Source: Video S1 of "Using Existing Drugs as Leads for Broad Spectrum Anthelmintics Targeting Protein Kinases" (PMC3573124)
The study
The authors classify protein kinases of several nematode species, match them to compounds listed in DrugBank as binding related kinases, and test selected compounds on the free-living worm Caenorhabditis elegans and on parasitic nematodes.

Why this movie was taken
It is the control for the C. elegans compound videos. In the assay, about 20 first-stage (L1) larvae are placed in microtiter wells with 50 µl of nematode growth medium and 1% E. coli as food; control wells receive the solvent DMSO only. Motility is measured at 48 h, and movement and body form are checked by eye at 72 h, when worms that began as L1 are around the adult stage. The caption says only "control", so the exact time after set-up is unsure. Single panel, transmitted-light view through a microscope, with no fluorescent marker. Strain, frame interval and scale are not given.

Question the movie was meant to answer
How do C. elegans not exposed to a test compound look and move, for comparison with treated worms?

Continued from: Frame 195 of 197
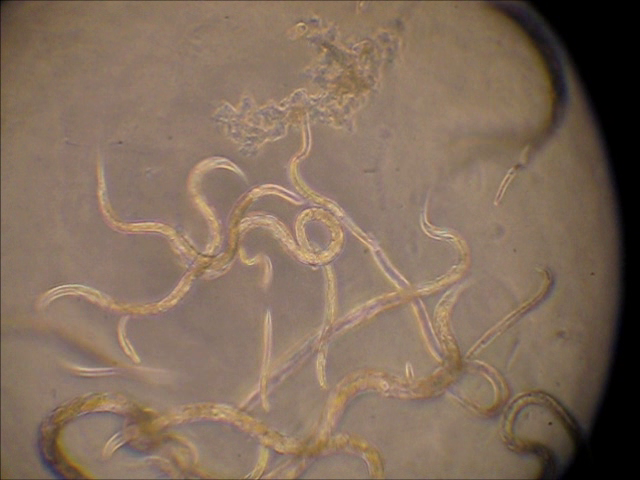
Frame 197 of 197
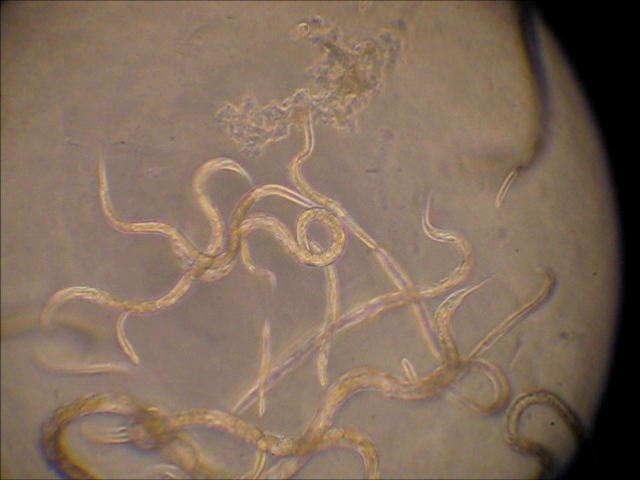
The untreated worms end the movie still bending, with fast and slow muscle activity side by side. The far-out-of-focus worm at upper right partly flattens its broad curve over two frames, so the shortened side is probably relaxing in another swimming stroke. The small worm below the left worm bows from a nearly straight, blurred length into a shallow U, and the upper crossing larva smooths its kinked S, probably as local one-sided contraction eases.

Most larger worms hold their postures. The central coil stays closed with its blunt tip again visible inside, as it was before the tip moved out and back, so this is one worm holding a spiral that it can still adjust.

As a control, these worms show intact bodies, reversible bending at every visible size, and long holds in some individuals. A drug effect would therefore be more convincing as a loss of bending across the population than as one still or coiled worm.

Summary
Each untreated *C. elegans* is a pressurised, flexible tube bent by dorsal and ventral muscle bands. In known physiology, motor neurons excite one side while inhibiting the other, so bends alternate and travel. No frame interval is given, so times are frame numbers.

From frame 1, thick worms lay among much thinner ones near a clump, probably bacterial food. Between frames 1 and 140, the sinuous worm repeatedly hooked and opened its probable head to one side on a body that reshaped only slowly, fitting separate head steering. It then turned the head out of the focal plane, straightened it outward by 171 and bent it to the opposite side by 178, so both sets of head muscles worked. Large worms made faster swimming-like strokes, including full reversals by frame 48, a loop straightening at 112–115 and another loop by 125. The worm at the right edge coiled by 61, loosened by 74 and coiled again by 137. A larva curled tightly by 137 and opened by 144; another formed a ring by 187 and unrolled by 195. One central worm stayed coiled from about 61 to 197, but moved its tip in and out of the coil. The thick bottom worm moved little, apart from one end that probably swung into view by about 70 and a slow arching by 171.

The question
The movie answers partly. Unexposed worms have smooth, intact, tapered bodies with granular interiors, and worms of every visible size bend reversibly. Body form is clearest in frames 1, 116 and 197; whole-body strokes in 40–48, 112–125 and 139–144; coiling and release in 61–74, 131–144 and 187–195; slow reversal of a head in 144–178. Control activity is uneven: some worms swim, some move one end, and some hold a posture. In other work, healthy *C. elegans* in liquid also alternate between swimming and quiescence (PMC2834598). A single still or coiled worm is therefore weak evidence of a drug effect.

The movie cannot give bend rates in real time, body lengths, feeding rate or exact age, and overlap and defocus prevent counting active worms. In the paper's movies with compounds 5 and 8, worms of mixed size also change posture, so any difference from this control needs bend rates measured with known frame timing; the compound 6 movie is too poorly focused to judge body form.

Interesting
1. Very different body sizes and an egg-like oval (clearest at frame 61) suggest that founders reproduced, so a well may mix generations. The oval is a little over a quarter as long as the smallest larvae, a plausible ratio for an egg and young larvae. I am moderately sure; uneven growth is the alternative. The rounded units in the bottom worm (frames 61–96) are about as large as the oval, but are still only possible embryos. Staging by vulva and gonad at higher magnification, with daily counts, would test this.

2. The central worm's coil lasts while neighbours move, perhaps reflecting sustained one-sided muscle tone or entanglement. Its tip goes on moving (inside the ring at 83–88, outside at 144, inside again by 155), so full quiescence or paralysis is less likely. I am fairly sure that the coil persists, but unsure of its cause. Isolating coiled worms, touching them and imaging muscle calcium would separate these.

3. Several worms stay crossed at nearly the same places, as at the dark junction on the bottom worm (frames 1–197). They may be aggregating, sharing food or held by sticky debris, which could restrict movement. Confidence is low, because crossing may be only projection. Focus stacks, different food densities and single-worm wells would test this.

